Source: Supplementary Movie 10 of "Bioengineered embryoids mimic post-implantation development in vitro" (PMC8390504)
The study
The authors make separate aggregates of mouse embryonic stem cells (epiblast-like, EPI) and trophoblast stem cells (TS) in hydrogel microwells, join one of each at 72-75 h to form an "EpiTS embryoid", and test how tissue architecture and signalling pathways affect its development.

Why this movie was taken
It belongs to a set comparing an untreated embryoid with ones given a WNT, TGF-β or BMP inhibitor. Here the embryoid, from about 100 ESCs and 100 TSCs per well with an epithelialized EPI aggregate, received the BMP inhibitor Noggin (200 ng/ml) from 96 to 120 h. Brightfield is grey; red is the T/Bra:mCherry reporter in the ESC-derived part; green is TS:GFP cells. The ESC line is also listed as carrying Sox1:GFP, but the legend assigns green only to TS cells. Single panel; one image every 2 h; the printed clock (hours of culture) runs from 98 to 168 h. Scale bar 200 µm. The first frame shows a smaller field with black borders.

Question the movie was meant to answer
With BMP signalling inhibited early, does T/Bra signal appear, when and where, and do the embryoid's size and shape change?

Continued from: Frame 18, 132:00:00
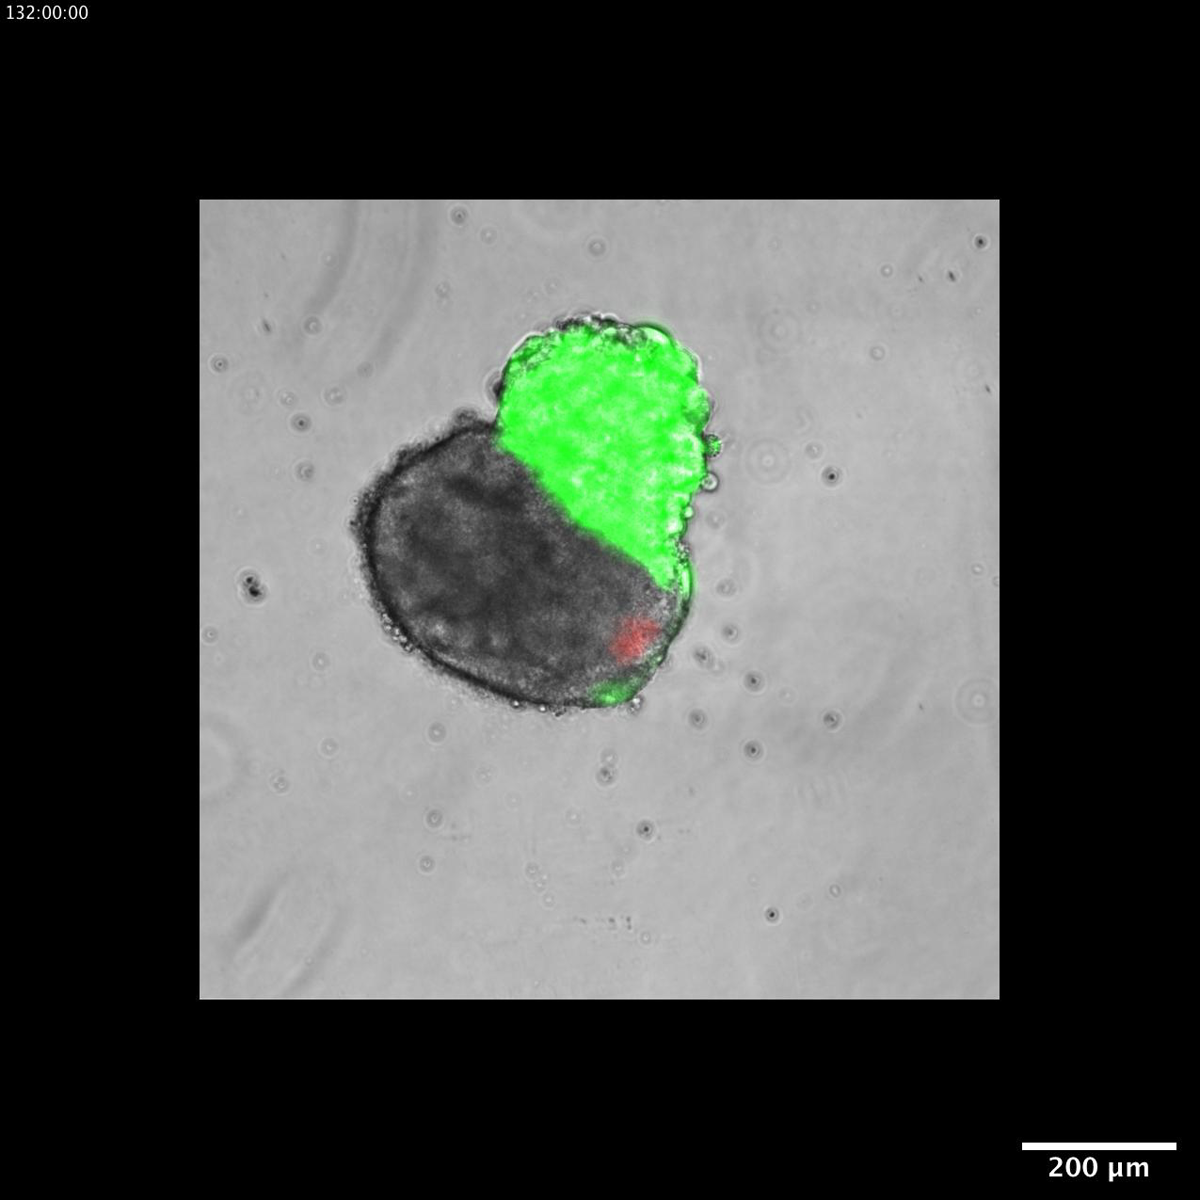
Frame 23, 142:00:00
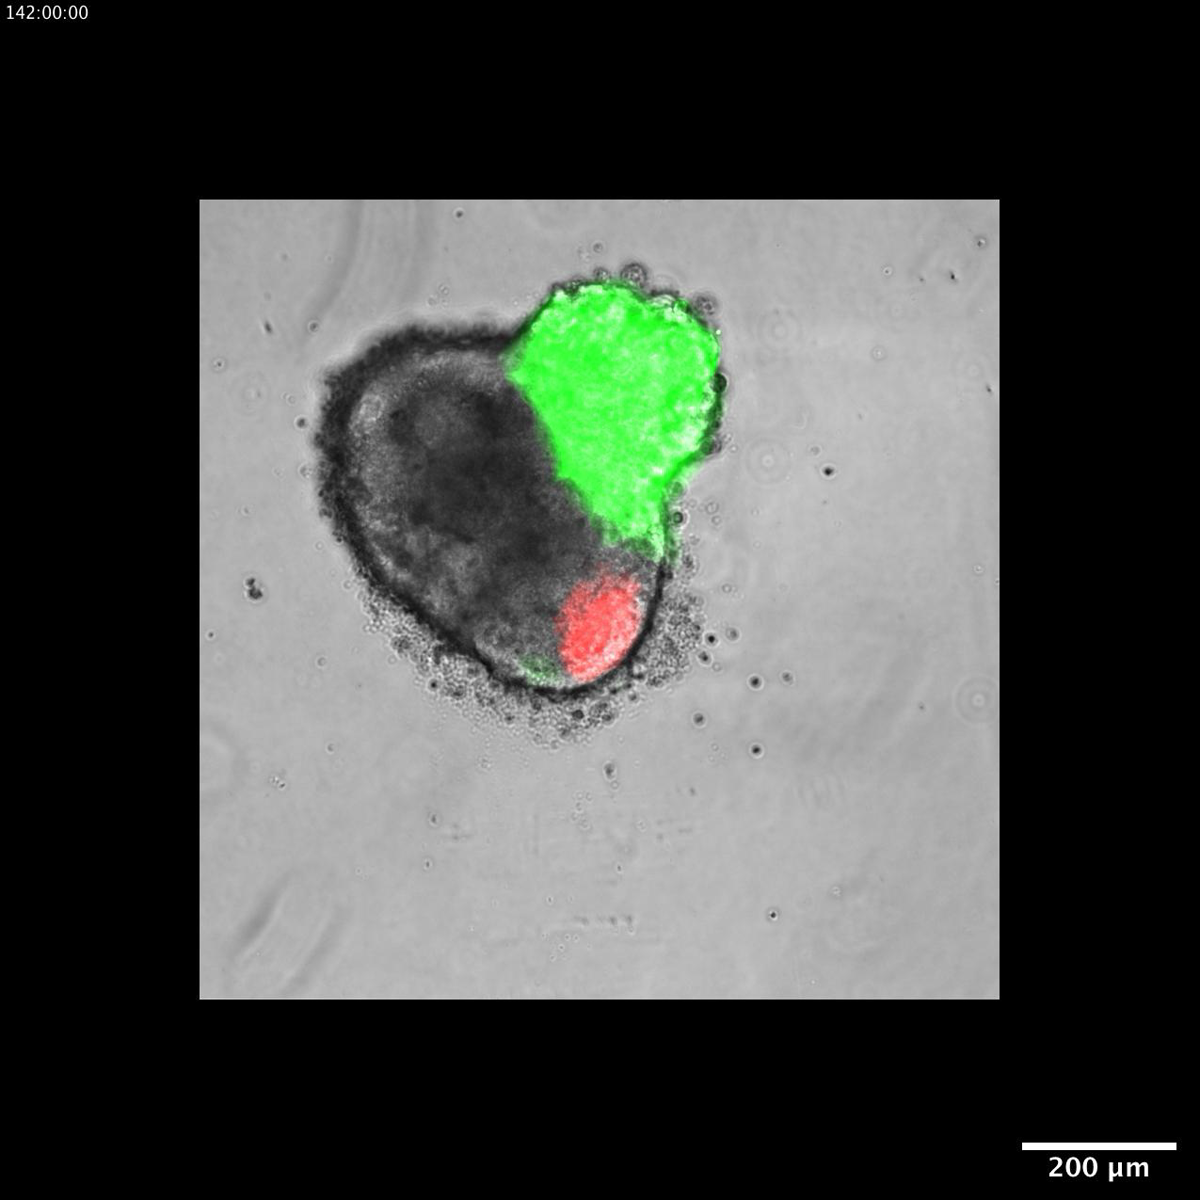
The EPI tissue is enlarging one coherent T/Bra domain at one end, with no second site appearing, so broken symmetry is being reinforced. T/Bra:mCherry brightens quickly to about 136 h, then the patch lengthens to roughly 150 by 95 µm, about four times its projected area at 132 h. Division alone could barely achieve this in 10 h, so neighbouring cells are probably also switching T/Bra on, perhaps through WNT/Nodal feedback, while accumulating mCherry pushes dim cells above detection. A narrow T/Bra-negative gap still separates the domain from TS.

The EPI lengthens by about 15% and tapers at the T/Bra end, but its opposite end also expands, so growth is not confined to T/Bra cells. TS size is steady. The TS tongue beside the domain shrinks from view by 142 h, which suggests T/Bra expansion does not need its continued cover, though slight turning could hide it. The distal GFP patch fades; its identity remains unresolved.

Shed cells, without detectable mCherry, form a cloud around the T/Bra end and adjacent flank by 142 h; the wall stays continuous.

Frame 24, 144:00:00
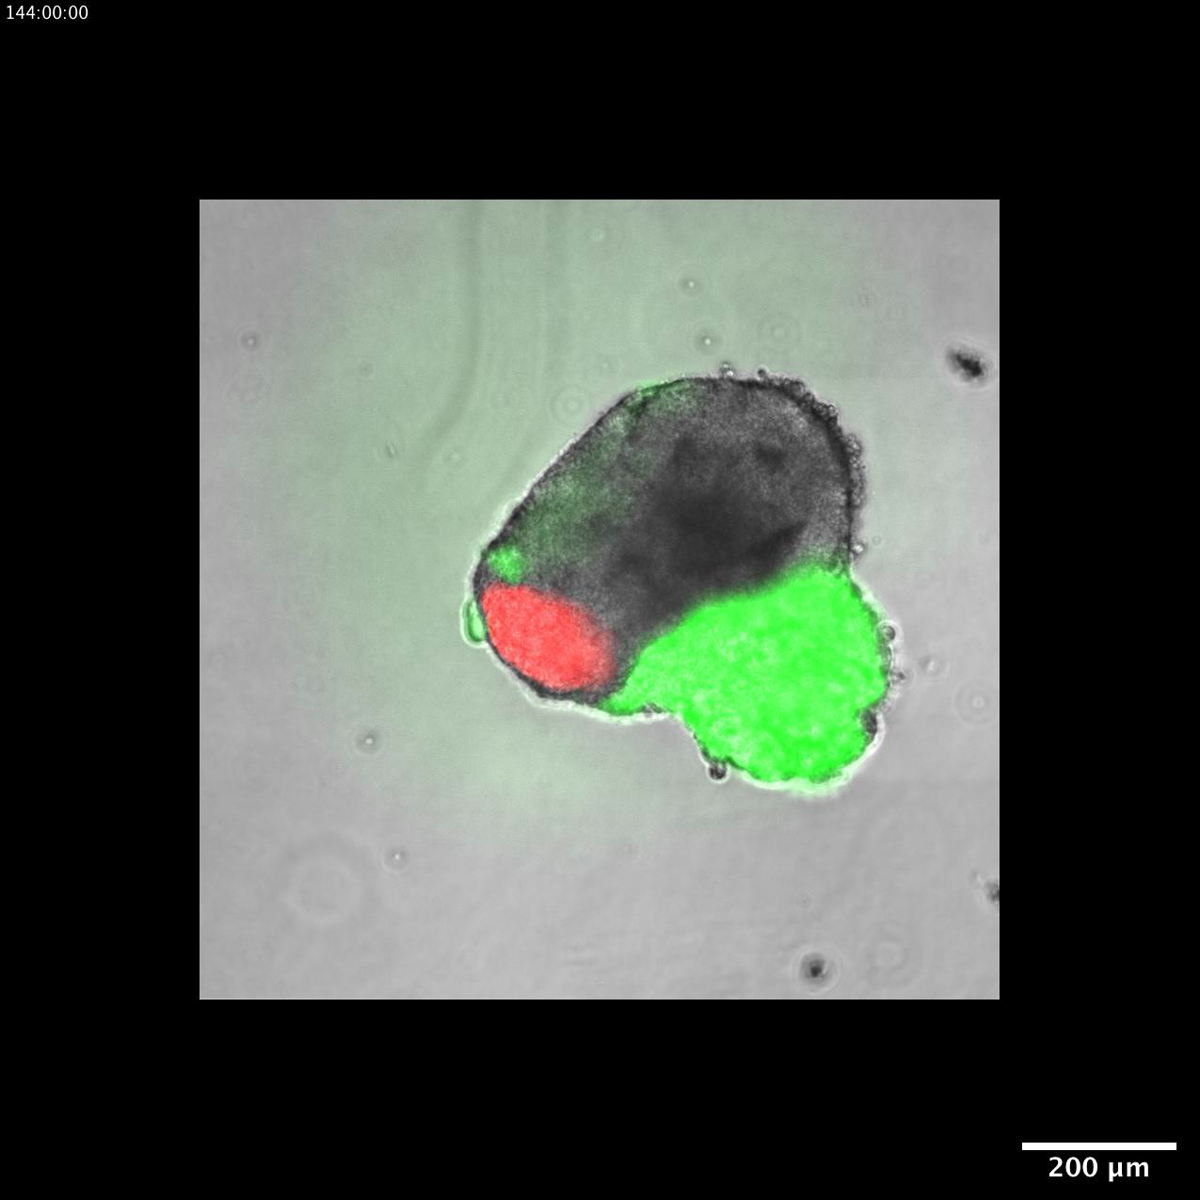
The EPI tissue keeps T/Bra confined to one domain at one end, now about 185 by 115 µm, with more uniform T/Bra:mCherry and a clearer edge. That fits continued reporter accumulation and recruitment of neighbouring cells, but tilt and focus could account for some of the apparent gain in only 2 h. A narrow T/Bra-negative gap still separates the domain from a tapering TS tip, and EPI size does not clearly change.

The embryoid has turned about a quarter-circle and lost its cloud of shed cells, as at 122 h, probably through another medium exchange. The EPI wall beneath is intact.

The GFP cluster bordering T/Bra on the side away from TS is bright again, so its earlier fading was probably not loss of those cells. Diffuse GFP also appears along the T/Bra-negative EPI flank farthest from TS. This could be early Sox1:GFP, marking neural-like cells, or thin TS cover; raised GFP background makes the increase itself uncertain.

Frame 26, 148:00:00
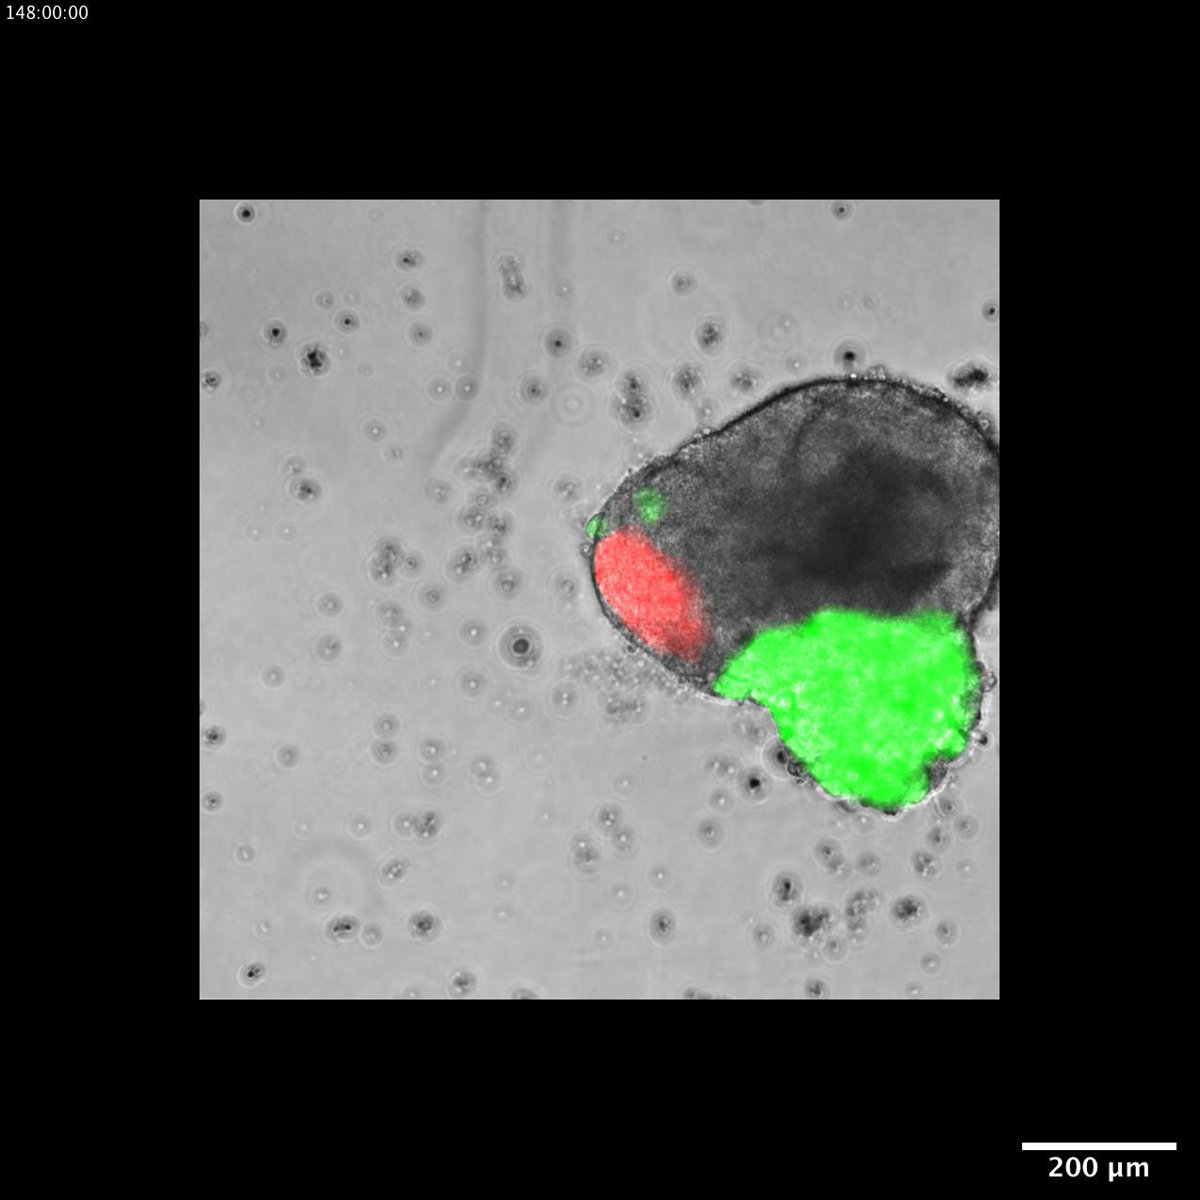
The EPI tissue holds T/Bra in one stable domain, and recruitment of new T/Bra cells appears to slow. The T/Bra:mCherry patch is now longer and narrower, about 195 by 90 µm, with no clear gain in projected area and no second site. The embryoid is turning and drifting, so tilt could explain the new shape. The T/Bra-negative gap facing TS persists and looks slightly wider, consistent with the domain not needing direct TS contact.

The diffuse GFP along the EPI flank disappears by 146 h together with the background haze. It was therefore probably background fluorescence, and my suggestion of early Sox1:GFP there loses its support. The small GFP cluster remains but now sits a little apart from the T/Bra edge; its identity is still open.

Shed cells lie scattered around the embryoid from 146 h, probably dispersed by a medium exchange and settling again. The visible EPI wall is intact, but its far end leaves the field, so growth cannot be measured.

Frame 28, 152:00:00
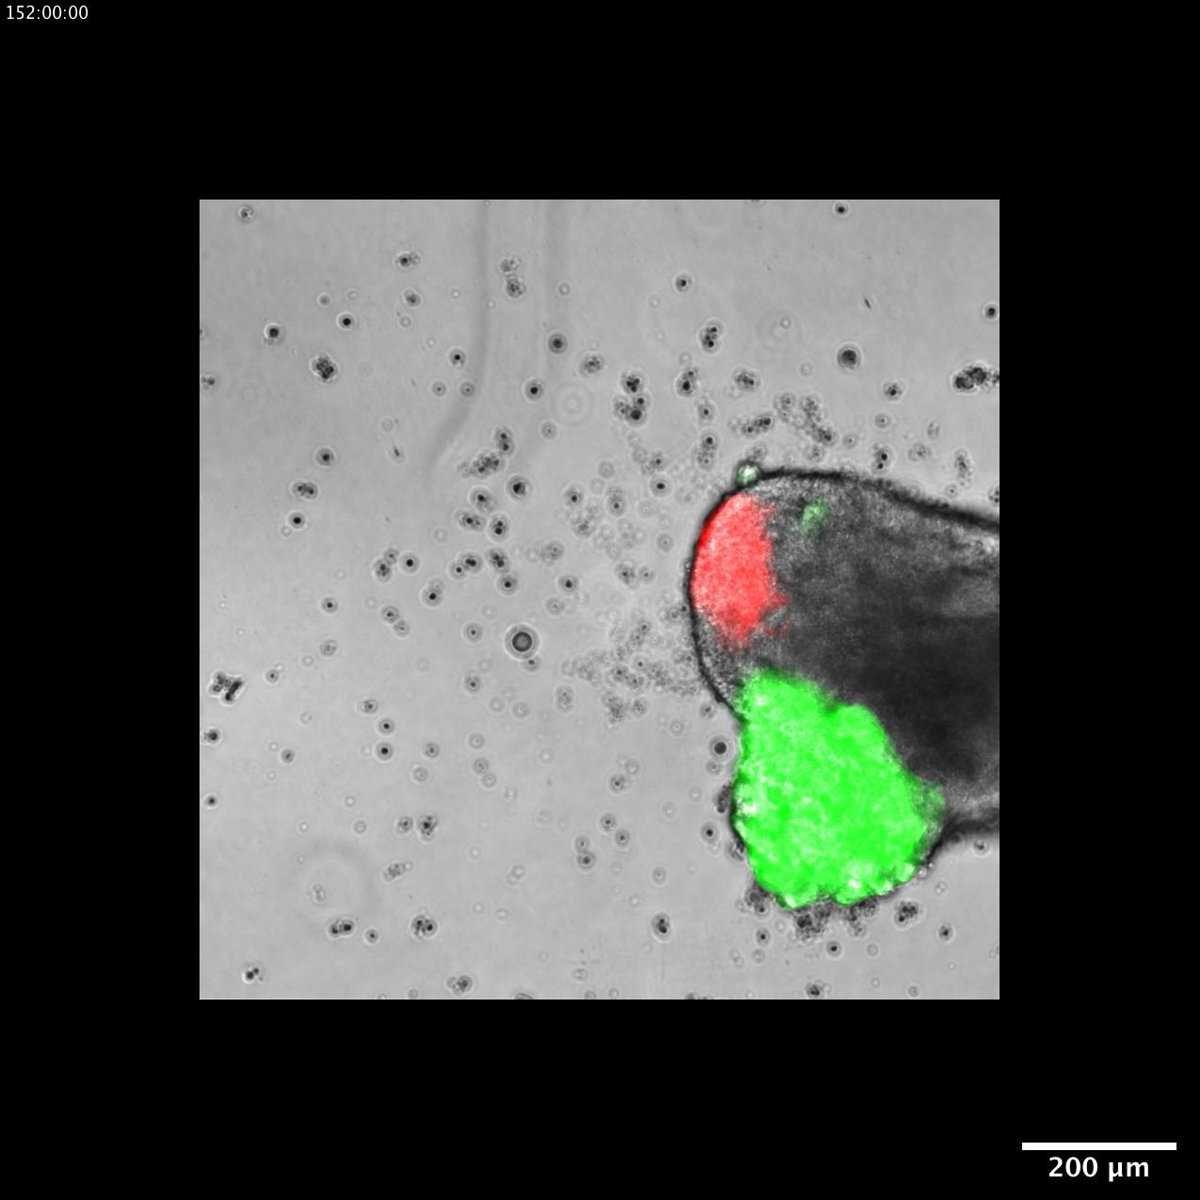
The EPI tissue keeps its single T/Bra domain at one end, about 205 by 120 µm, with only some 7% more projected area than at 148 h. Recruitment therefore looks slow rather than stopped, although turning limits what so small a difference can show. The T/Bra-negative gap facing TS persists at about 35 µm, so the limit on that side is stable.

By 152 h the domain's inner margin looks ragged, with faint T/Bra:mCherry specks just beyond the main patch; at 150 h a separate faint speck also lies on its distal side. These could be newly positive neighbours or T/Bra cells loosening and moving inward, as in streak-like EMT, but sharper focus could reveal the same irregularity, and no cell can be followed leaving. The outer wall stays continuous.

GFP near the T/Bra end marks two separate places. One is a rounded cell, or a few, attached outside the wall; it was already there at 144 h and stands out clearly from 150 h, more like a stray TS cell or an extruded cell than part of the epithelium. The other, inside the wall, dims and remains unidentified.

The embryoid rotates and drifts farther out of the field, so EPI elongation cannot be judged. TS size is broadly steady.

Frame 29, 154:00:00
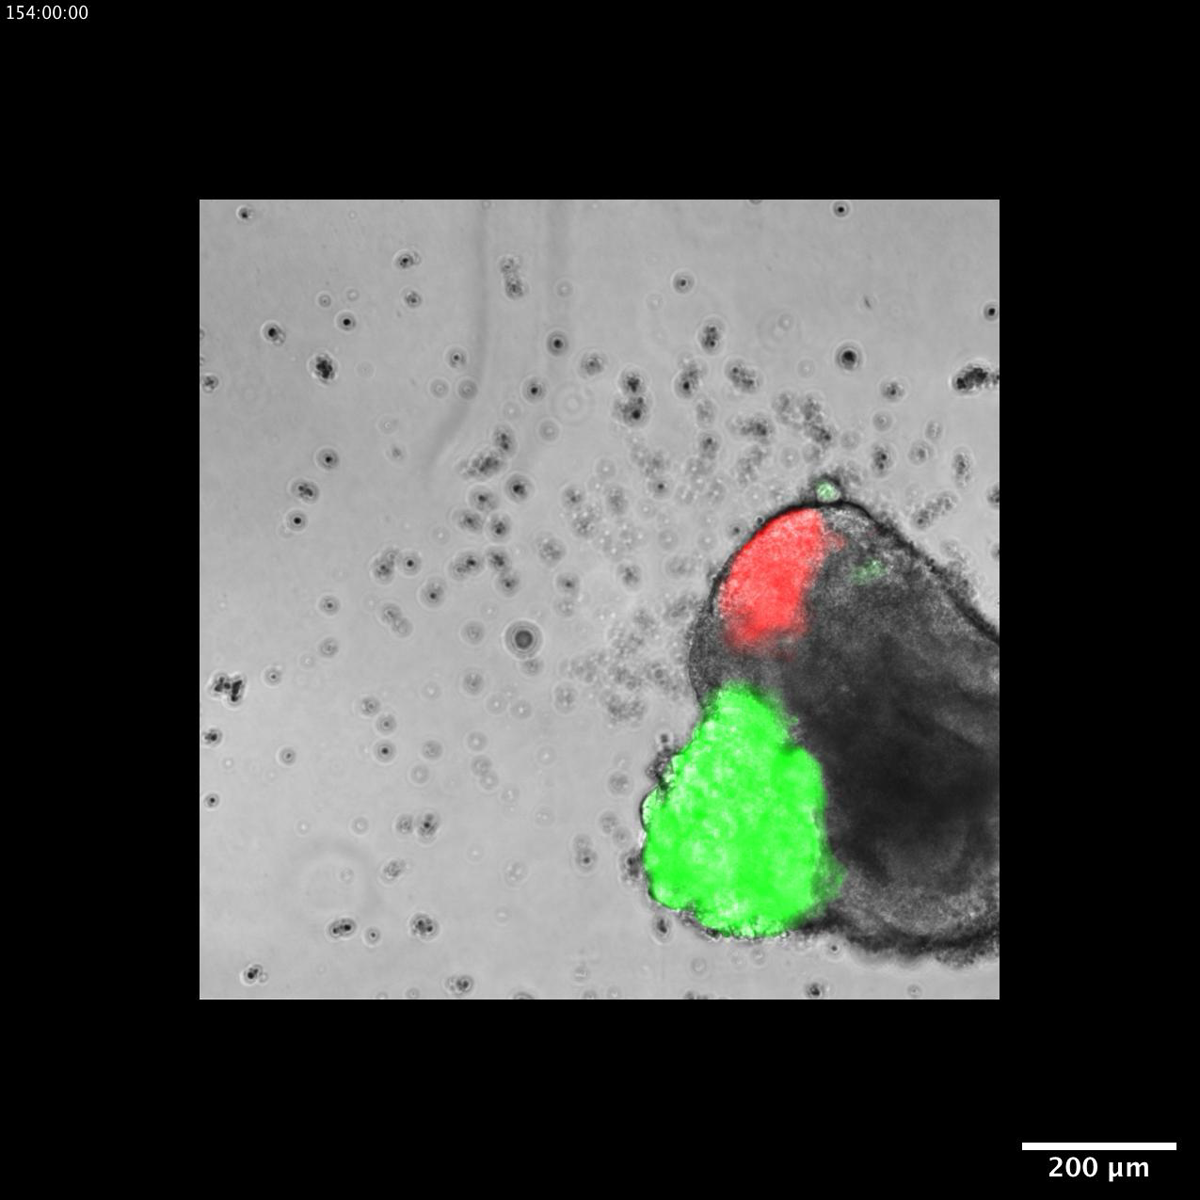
The EPI tissue keeps T/Bra in a single end domain that is still enlarging slowly, to about 215 by 120 µm. Its projected area is about 7% larger than at 152 h and 15% larger than at 148 h. Division and further recruitment would both give this, and turning may add a little. The inner T/Bra:mCherry margin, ragged at 152 h, is smoother beside TS, with only faint haze and a small distal spur, so the raggedness was more likely focus than migrating cells. T/Bra-negative tissue, about 40 µm wide, still separates the domain from TS.

The embryoid turns by roughly 20-25° while loose cells nearby barely move, so medium flow is unlikely. Growth pushing against the well is possible. The turn reveals more of the EPI beyond TS: it spans at least 600 µm from the T/Bra end to that opposite wall, against about 500 µm at 142 h. Growth has therefore probably continued, though tilt may contribute and the far side remains cropped. The T/Bra end still tapers bluntly.

TS size is steady. The protruding GFP-positive cell moves with the wall, showing that it is attached.

